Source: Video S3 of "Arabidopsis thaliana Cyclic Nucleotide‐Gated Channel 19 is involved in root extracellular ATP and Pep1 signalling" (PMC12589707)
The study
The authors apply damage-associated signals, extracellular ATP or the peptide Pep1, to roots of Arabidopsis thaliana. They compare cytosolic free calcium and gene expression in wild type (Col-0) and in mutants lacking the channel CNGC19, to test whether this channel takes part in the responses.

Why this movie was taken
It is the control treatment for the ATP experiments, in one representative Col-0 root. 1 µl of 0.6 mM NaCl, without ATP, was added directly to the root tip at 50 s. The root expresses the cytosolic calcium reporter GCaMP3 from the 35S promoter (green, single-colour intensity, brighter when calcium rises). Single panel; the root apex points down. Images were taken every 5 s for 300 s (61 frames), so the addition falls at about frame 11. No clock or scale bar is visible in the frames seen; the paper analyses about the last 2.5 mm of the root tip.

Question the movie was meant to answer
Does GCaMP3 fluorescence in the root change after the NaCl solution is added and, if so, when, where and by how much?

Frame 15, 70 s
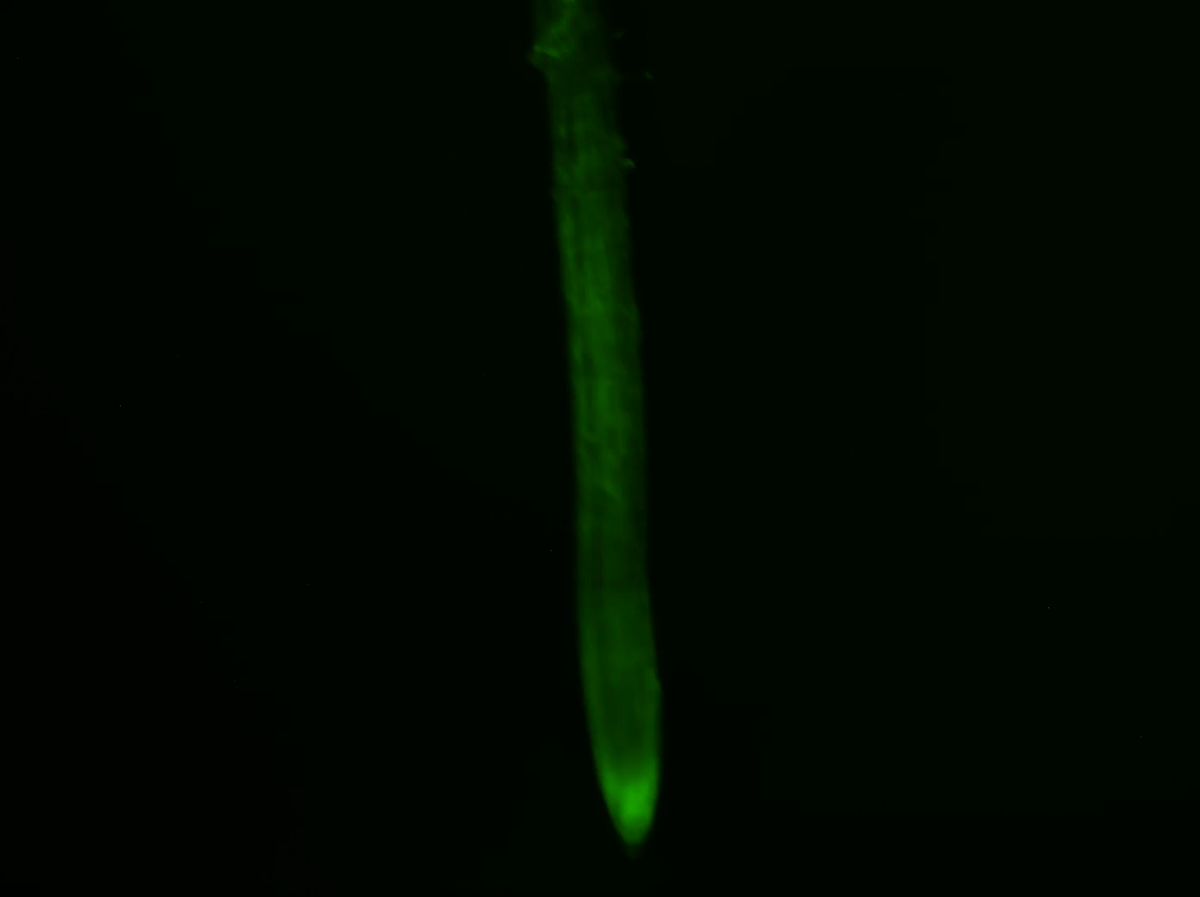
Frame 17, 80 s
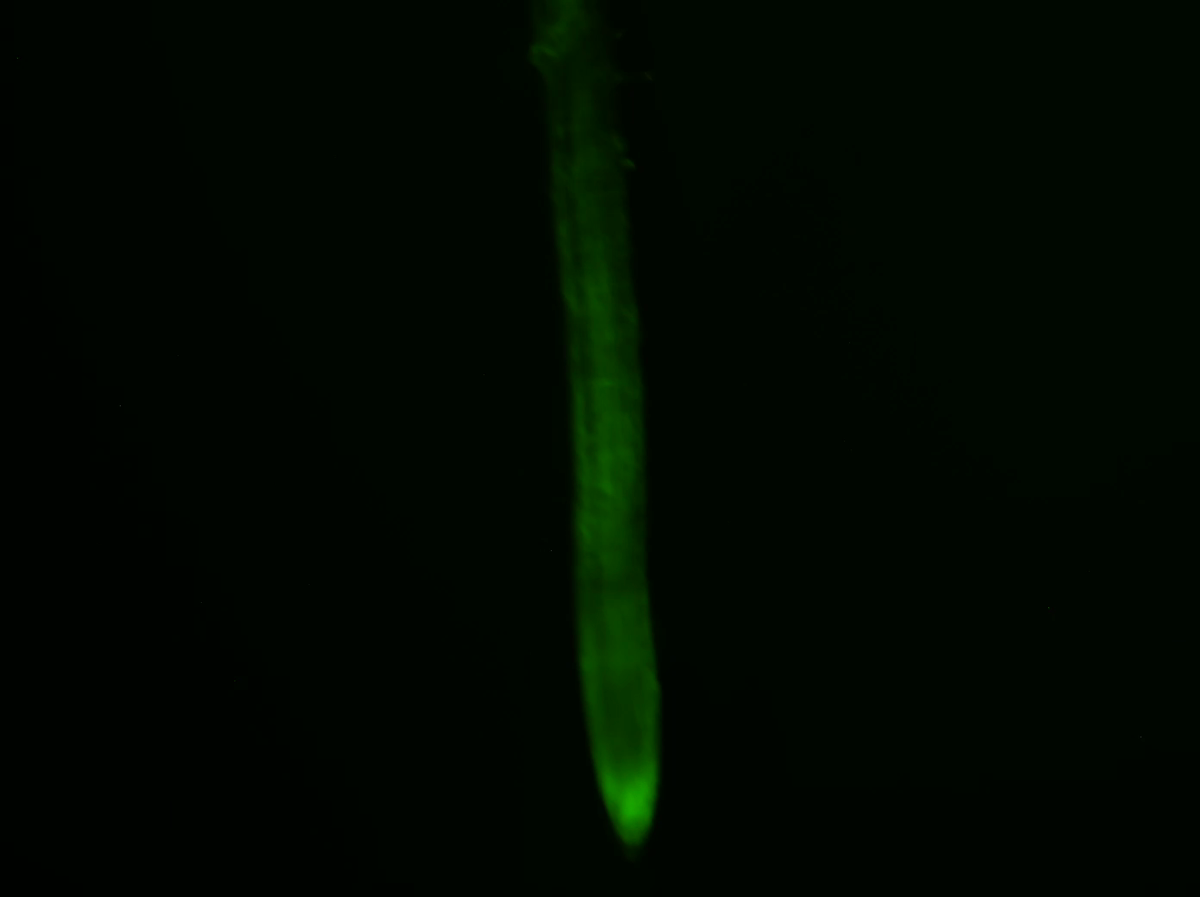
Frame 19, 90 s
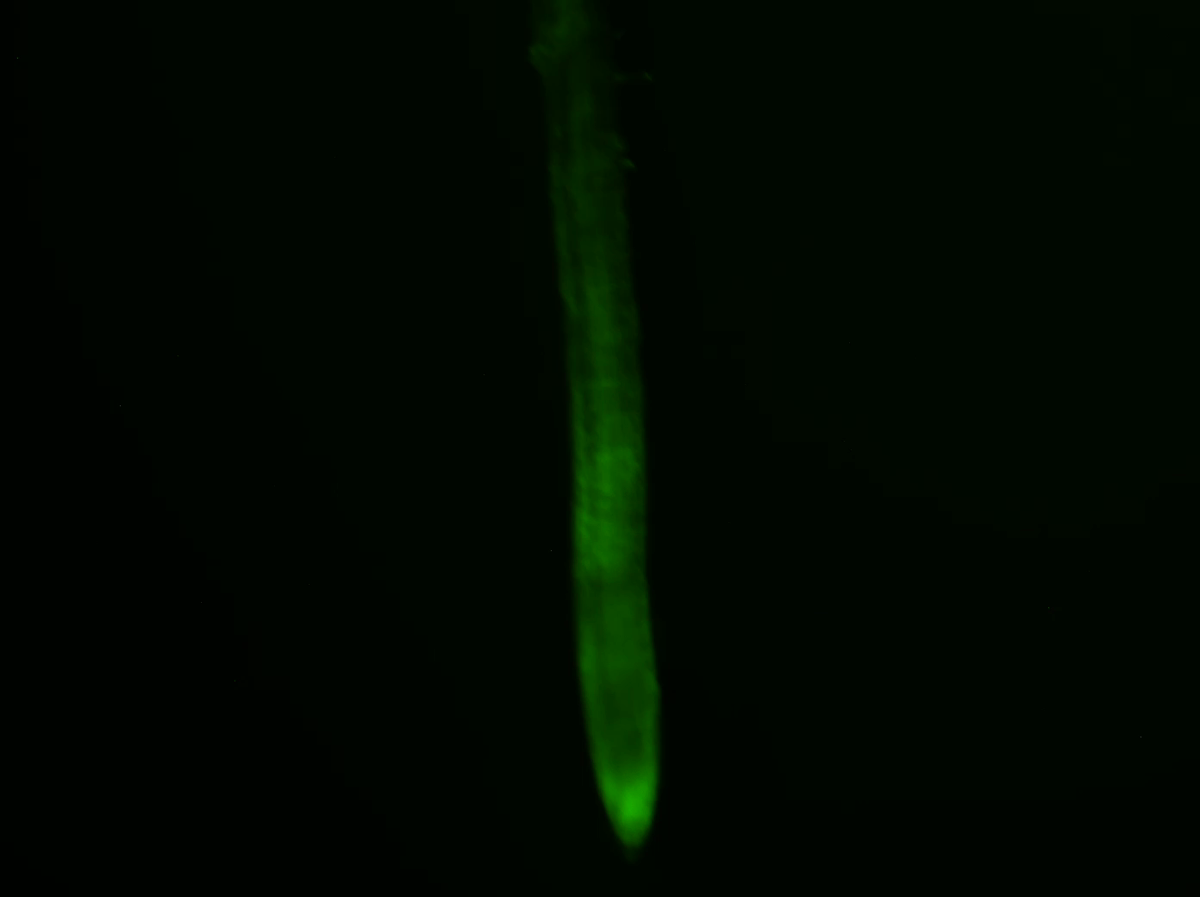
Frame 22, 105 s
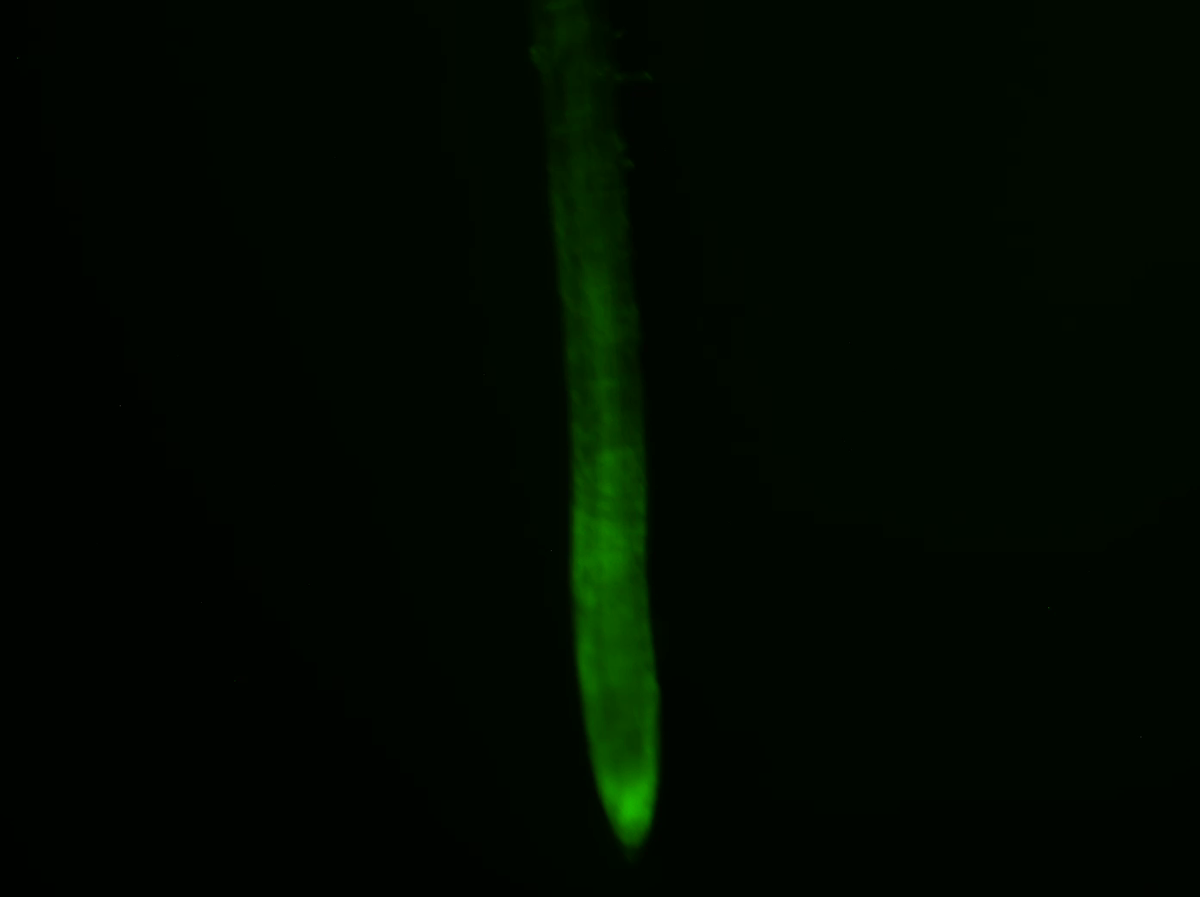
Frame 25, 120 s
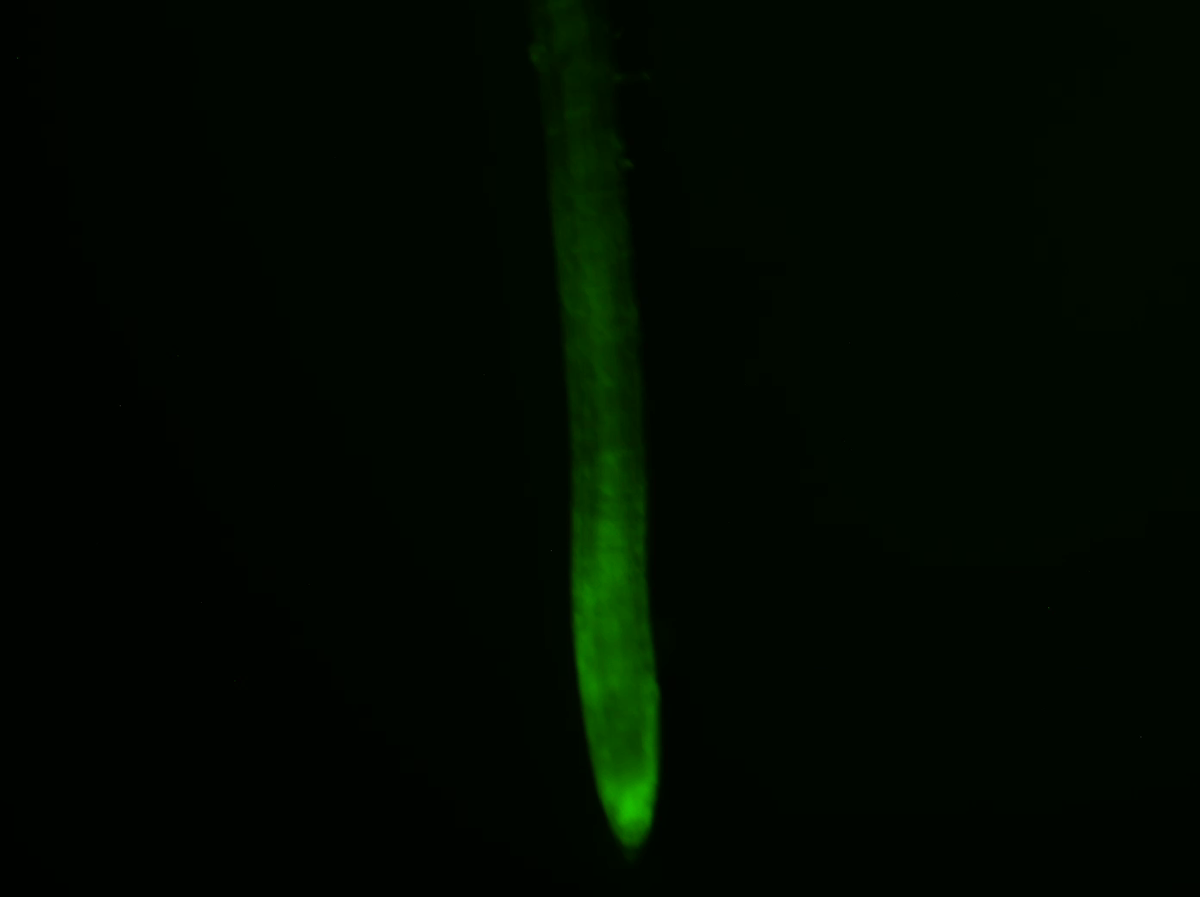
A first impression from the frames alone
A slow band travels toward the tip at nearly steady pace after the near-simultaneous onset. Seen: between 70 and 120 s a band about one to two diameters long advances roughly three-quarters of a root diameter per 10 s, with recovery behind it, then builds in place near the lateral root cap shoulder by 145-150 s. It runs toward the treated site. Inference: it could be a cell-to-cell relay, a slowly moving liquid or strain front, or a developmental delay gradient in which younger cells respond later to one shared stimulus and nothing travels. A steady pace fits simple diffusion poorly. The last option would make this a map of cell maturity rather than a wave.

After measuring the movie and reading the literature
Control drop sends slow calcium band toward root tip
After a drop of weak salt control solution, the older part of an Arabidopsis root lights up with calcium almost at once, and then a bright band appears lower and lower toward the growing tip over about 80 seconds; whether a signal travels or younger cells simply respond later is not settled.

In both NaCl control roots (2 of 2), and in 3 of 3 measured roots without ATP, the older root responds to a drop on the tip almost together and tissue nearer the tip responds progressively later. A third control movie, S8, showed no obvious band but was not measured. The tests that would show why (ablation, dye, uniform perfusion) cannot be run here, so the cause is untested.

Seen in S3: from about 430 px above the apex upward, half-rise falls at 57-59 s. Below, it comes at 65 s (410 px), 72 s (350 px), 91 s (270 px) and 118 s (150 px), and peaks move from 65 to 145 s with recovery behind. There is no drift or saturation; codec blocks add little. The pace is not steady: it slows from 11 to 4 px/s, a square-root curve fits as well as a line in S3 and better in S4, and the meristem lights partly out of order. In the ATP roots the front is faster and meets an apical response.

Inferred: I slightly favour a gradient of delay (42%) over a weakening relay (40%). The unresponsive tip dims at 55 s at all four positions measured, which suggests early wetting, and later cells tend to rise more slowly (Spearman 0.71, 0.85, 0.98 in S3, S4, S5). But within the clean stretch of S3, 402-294 px, rise time is flat at 18-21 s, as a relay predicts, and the start of the delay matches the resting-brightness landmark in S3 and S1 only, not S2, S4 or S5. A liquid or solute front keeps 13%: in S8 a dark zone at the tip shrinks tipward over about 160 s.

The paper's Fig. S1 legend reports a two-peaked control response, alike in both genotypes (n=16, 15), but the text I read describes no moving band. The supplementary images could not be opened, so the stills may show it. The nearest paper I opened, PMC9871814, reports tipward waves of 5-11 um/s after salt or PEG on the upper root; mine is about 12-16 um/s on an estimated scale. Two earlier papers from this laboratory report little or no change with control solution, which counts against generality. What is left as new is the setting: a mild drop on the tip. The practical point, inferred, is that a late calcium rise in young root may come from the drop itself.

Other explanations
Cell-to-cell relay from the mature/elongation border, weakening into the meristem: about 40%. For: continuous band; flat rise time in the clean part of S3; speed near published slow tipward waves (5.2-11 um/s, PMC9871814); in S4 a second phase also peaks later shootward (frames 25-32 from 380 to 740 px, Spearman 0.97; 0.46, p=0.13 in S3), as if activity spread both ways. Against: speed varies several-fold along and between roots; near-simultaneous older root; rise broadens near the meristem.

Liquid, solute or strain front: about 13%. For: square-root fit equal (S3) or better (S4); in S8 a dark, apparently optical zone at the tip appears by 55 s and shrinks tipward until about frame 44, so liquid can leave slow tipward optical change for ~160 s. Against: early dimming in S3; dF/F0 of 1-2 and return to baseline; the drop was placed at the tip. Edge sharpening is seen mainly above 390 px, where the calcium rise begins too, so it does not date wetting at the tip.

Optical, focus or codec artefact as the whole cause: about 5%. For: focus change at 50-60 s, 64-px ratio 1.14. Against: no drift, no saturation, similar front in S4 and S5.

Apical eATP-type origin: not supported; at 50 px S3 changes by at most 0.10, against 0.78 (S1) and 1.69 (S2), both clipped plateaus.

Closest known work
Nearest, opened: PMC9871814. GCaMP3 Arabidopsis roots in a two-way flow chip: one-sided NaCl at the differentiation zone gives a secondary wave to the tip at 5.2 um/s (n=10); PEG gives waves both ways at 11 um/s (n=5). Same: reporter, direction, order of speed. Differs: stronger osmotic stress away from the tip, signal leaves the treated site. Left as new: a tipward front after a mild control drop placed on the tip itself, with near-simultaneous onset in older root.
PMC10286661 (opened): same laboratory; control solution 'led to little change' in GCaMP3 (n=4-7 roots per group); its control videos were not available to me.
PMC6943698 (opened): control solution gave no fluorescence increase. Both count against generality.
Search entries only: PMC7570281 (touch, aequorin); PMC12187931 (laser ablation waves). PMC4035928 (Choi 2014, salt wave) could not be opened.

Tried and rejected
Codec blocks: grid ratios 0.98-1.14 in S3; not the main cause, small contribution not excluded. Drift: none. Meniscus in background: ~6 grey levels, one-frame flash at frame 11, no trackable edge; uninformative. Halo as wetting measure: inconsistent. Edge sharpening: confounded with the rise. Resting brightness as predictor of delay onset: fails across five roots. Left-right lag: ~0.5 frame in older root, noisy near the tip, not interpreted. S4 below 200 px: amplitude under 0.35, not used. Claim that the band explains the published second peak: dropped, ROI positions in S3 are unknown and older root has its own second phase. First view used a wrong crop.

